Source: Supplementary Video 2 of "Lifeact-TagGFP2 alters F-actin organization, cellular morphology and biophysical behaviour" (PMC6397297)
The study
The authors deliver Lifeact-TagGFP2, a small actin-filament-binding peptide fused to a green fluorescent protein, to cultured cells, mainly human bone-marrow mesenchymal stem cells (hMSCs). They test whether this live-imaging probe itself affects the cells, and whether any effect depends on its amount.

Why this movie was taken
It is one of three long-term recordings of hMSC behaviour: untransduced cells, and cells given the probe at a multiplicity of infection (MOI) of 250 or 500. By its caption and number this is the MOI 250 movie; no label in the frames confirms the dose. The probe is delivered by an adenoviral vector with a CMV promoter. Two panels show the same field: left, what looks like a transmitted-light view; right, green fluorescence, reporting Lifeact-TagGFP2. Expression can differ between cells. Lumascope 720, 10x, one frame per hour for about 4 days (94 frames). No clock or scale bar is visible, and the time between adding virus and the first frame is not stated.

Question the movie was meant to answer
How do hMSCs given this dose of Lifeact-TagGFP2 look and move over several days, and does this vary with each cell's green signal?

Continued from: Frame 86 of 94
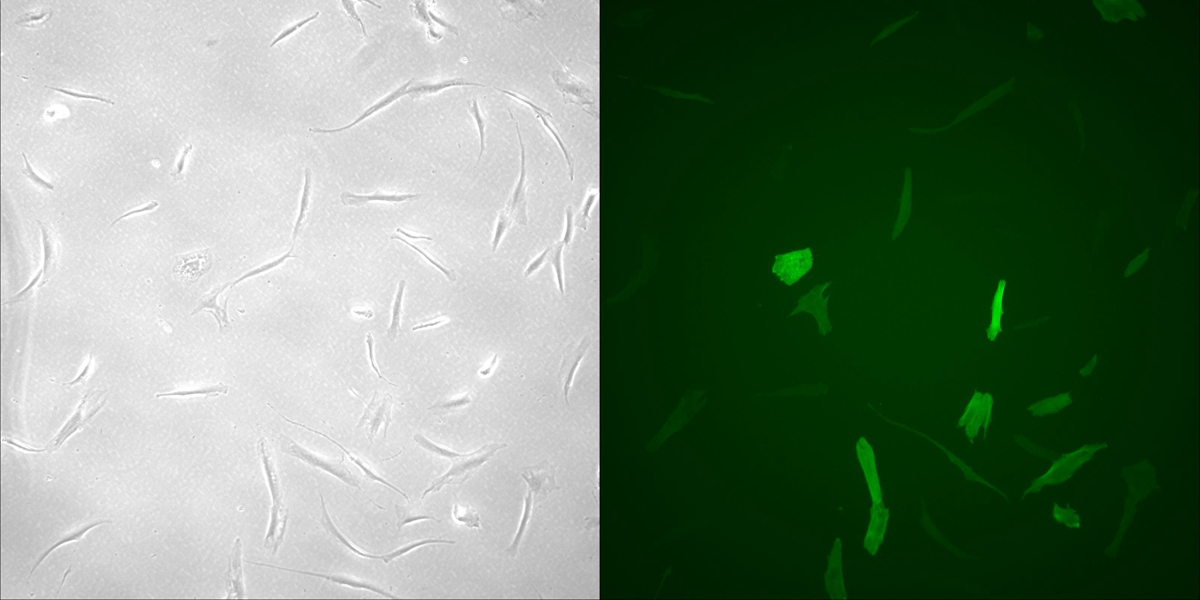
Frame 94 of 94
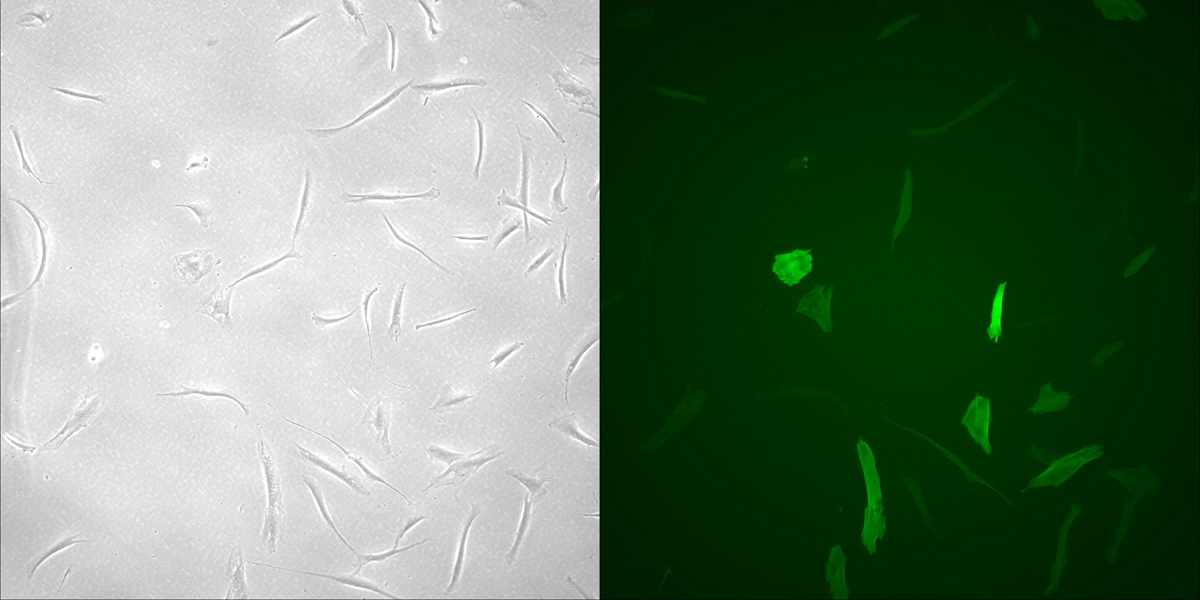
To the end most hMSCs remain dynamic, but the two brightest are almost still. The cell left of centre, now compact rather than elongated, and the slender one right of centre each add roughly 10–15% more probe while their bodies hardly shift. The broad cell below centre is livelier: it loses its prongs within about two hours, then settles into a wedge with one bright edge on the same ground, so its fraying was reversible, probably refilled by lamella.

Label again does not prevent crawling. A compact labelled cell at lower right spreads, recompacts by frame 89 slightly lower down, then stretches into a dimmer, slender spindle, probably because similar probe occupies a thinner body. The threadlike spindle still holds its tail.

Unlabelled cells cross at upper right, while a long, thin neighbour shortens sharply in the last hour, consistent with rear release. At upper left, a faintly labelled cell rounds, then becomes small and irregular; division and death remain unresolved.

Across tracked cells in the last day, net travel over six hours falls only weakly with signal (rank correlation about −0.4), and the dim central spindle stays as fixed as the bright cells. The movie thus supports a loose association between strong signal and low net travel, without showing that the probe causes it.

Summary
These hMSCs crawl by pushing out actin-rich lamellae and pulling with stress fibres on adhesions, while the adenoviral CMV promoter makes them synthesise an actin-binding probe in cell-specific amounts. In frames 1–4 (0–3 h) they remodel freely with almost no detectable Lifeact-TagGFP2, which gives a low-probe baseline. Signal becomes traceable in a few cells by frame 8 (7 h), in about a dozen by frame 16 (15 h), and spreads unevenly by frame 25 (24 h); labelled cells still stretch, contract and crawl. Frame 26 follows a recording gap, shared with the companion recordings, so later times are minimum values. Probe levels then diverge: between frames 26 and 94 whole-cell signal rises about fivefold in the brightest cell, left of centre, and more than tenfold in the one right of centre, levels off late in the broad cell below centre, and falls in the central spindle. As the two brightest fill, they switch direction over shorter distances and almost stop by frames 74–94; hourly change in outline drops as well, from about 20% to 4–5% left of centre and from about 44% to 10% right of centre. The brightest also fills with vacuole-like bodies from about frame 66.

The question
Partly answered. hMSCs in this movie mostly stay adherent and dynamic for days, mainly as spindles. Strongly labelled cells left of, right of and below centre end with little net travel, and across tracked cells six-hour displacement falls weakly with signal (rank correlation about −0.3 to −0.4). The link is loose: the brightest cell still crawled most of its length in frames 26–38, the dim central spindle and the barely labelled spindle above centre also stay put, and clearly labelled cells crawl at the lower edge in frames 62–94. Causation stays open. In the companion recording without virus, several spindles also hold the same ground for a day or more, so slowing with time in culture needs no probe. Virus may also enter some cell states more readily, few bright cells are present, and the gap breaks tracks.

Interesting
First, the brightest cell becomes vacuole-filled, compact and still. Several labelled cells in the companion MOI 500 recording fill with similar bodies, and none stood out among the untransduced cells sampled, which hints at a load-related stress. Sure of the change, unsure whether probe, virus or strong expression causes it. Test with an empty or fluorophore-only adenovirus at the same dose, lysosome and macropinosome dyes, and viability markers.

Second, before stopping, that cell shifts intense spots between its ends around frames 40–59 and moves toward each in turn, as if competing fronts prevent lasting polarity. In other work Lifeact competes with cofilin and myosin for actin [PMC7717565], so slower turnover is one possible cause. Moderate confidence in front switching, low in the cause. Test with higher magnification, a Rac activity sensor and a non-actin-binding fluorescent control.

Third, some anchored cells keep company. The central spindle stays in touch with a left-hand neighbour at its lower end from about frame 38 to 94, and the labelled pair below centre looks like one continuous body by frame 94. Adhesion may restrain movement independently of probe; fusion of the pair is possible. The threadlike spindle held from about frame 70 is weaker evidence of slow rear release, because untransduced cells also draw out long, lasting tails. Test with N-cadherin blocking, nuclear and membrane labels, and tagged paxillin.

